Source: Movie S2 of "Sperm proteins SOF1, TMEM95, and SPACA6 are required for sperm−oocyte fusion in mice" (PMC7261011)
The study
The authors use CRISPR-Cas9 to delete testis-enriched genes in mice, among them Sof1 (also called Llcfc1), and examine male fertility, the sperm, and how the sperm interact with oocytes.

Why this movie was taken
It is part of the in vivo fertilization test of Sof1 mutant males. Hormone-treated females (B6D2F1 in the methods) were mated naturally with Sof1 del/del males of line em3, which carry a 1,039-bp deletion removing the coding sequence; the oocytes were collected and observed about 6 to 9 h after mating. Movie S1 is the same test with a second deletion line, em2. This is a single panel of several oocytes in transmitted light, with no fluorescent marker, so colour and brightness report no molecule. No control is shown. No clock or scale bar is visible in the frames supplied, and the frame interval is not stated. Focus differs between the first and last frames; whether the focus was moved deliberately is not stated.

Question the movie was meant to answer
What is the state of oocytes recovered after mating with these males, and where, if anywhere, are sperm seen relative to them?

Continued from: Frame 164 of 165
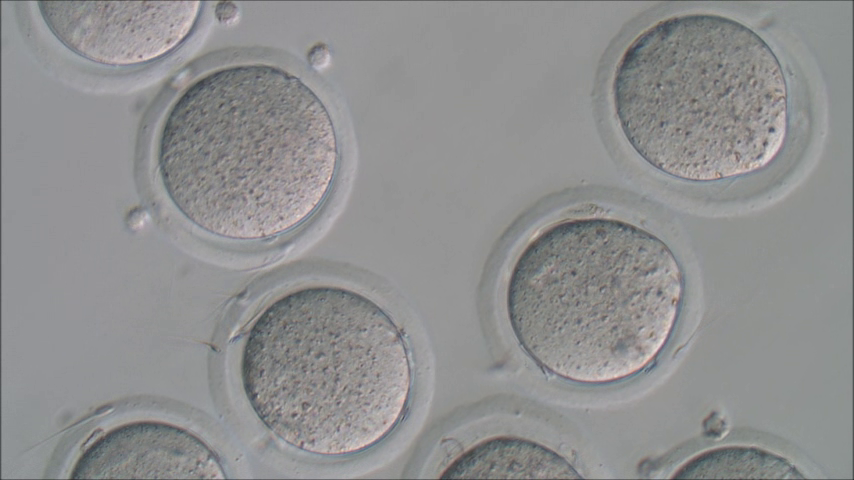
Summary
Ovulated mouse eggs wait in meiotic arrest inside the zona pellucida; normally a sperm crosses this coat, binds the oolemma and fuses, activating the egg. Here the eggs keep granular cytoplasm throughout, with no clear pronuclei or second polar body. Focus moves repeatedly through the eggs (mainly frames 57–81, 93, 105–111 and 123–145), but between these moves the eggs stay nearly unchanged while sperm move. Near the egg surface (frames 1–57 and 109–122), close-set tails over the upper-left oocyte change spacing and shape while the small bodies at their end stay put. Near the midplane (frames 75–104 and 141–164), probable tails follow the oolemma beneath the zona, while other sperm beat from anchored heads on the outer coat. At frames 141–164, with focus nearly steady until the end, a sperm inside the lower-central oocyte's zona reverses the direction of its tail, and a dark body, probably a sperm head, slides along the right-central oocyte for about a tenth of its circumference. No frame interval is given, so these events cannot be put in minutes.

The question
The movie answers partly. The eggs look unfertilized, best shown near the midplanes at frames 75, 81, 141 and 164, although without DNA staining a missed nucleus or polar body is possible, especially in the right-central oocyte. Sperm are clearly present on the outer zona (frames 81 and 164). Others are very probably in the perivitelline space, and alive: over the upper-left egg at frames 64 and 111, and beside the oolemma of the lower-central, right-central and bottom-central eggs at 75 and 141–164. Sof1-deleted sperm therefore reach the eggs and very probably cross the zona, yet fertilization seems to fail afterwards. The companion movies, of the other deletion line and of in vitro fertilization with Sof1-mutant sperm, also show filaments beneath the zonae. Binding and fusion cannot be separated here, and no control is shown; other work lists SOF1 among the sperm proteins needed for gamete fusion (PMC8055269).

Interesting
First, beating sperm remain on the outer zona while others are moving inside. In normal eggs, fusion triggers cortical granule release, and ovastacin cleaves ZP2, which stops sperm binding (PMC5293279). Persistent binding could mean this block was never set. I am fairly sure of the tethering, less of the cause; ZP2 cleavage and cortical granule staining would test it.

Second, sperm inside the coat behave differently. The upper-left oocyte's group keeps its heads together with tails beating in near parallel, the lower-central and bottom-central eggs hold sperm whose heads stay at the inner face of the zona while the tails swing, and the right-central one has a probable head that travels. This could reflect a shared entry region, attachment to the zona or oolemma, or crowding. Motion is clear, its cause a guess. Confocal stacks with DNA, acrosome and JUNO staining would map heads and count sperm per egg.

Third, the right-central oocyte has a round, superficial body near its cortex and separate textured material beneath its zona. They could be a vacuole or polar body and a degenerating first polar body. I am unsure; DNA and spindle staining would identify both and confirm the meiotic stage.

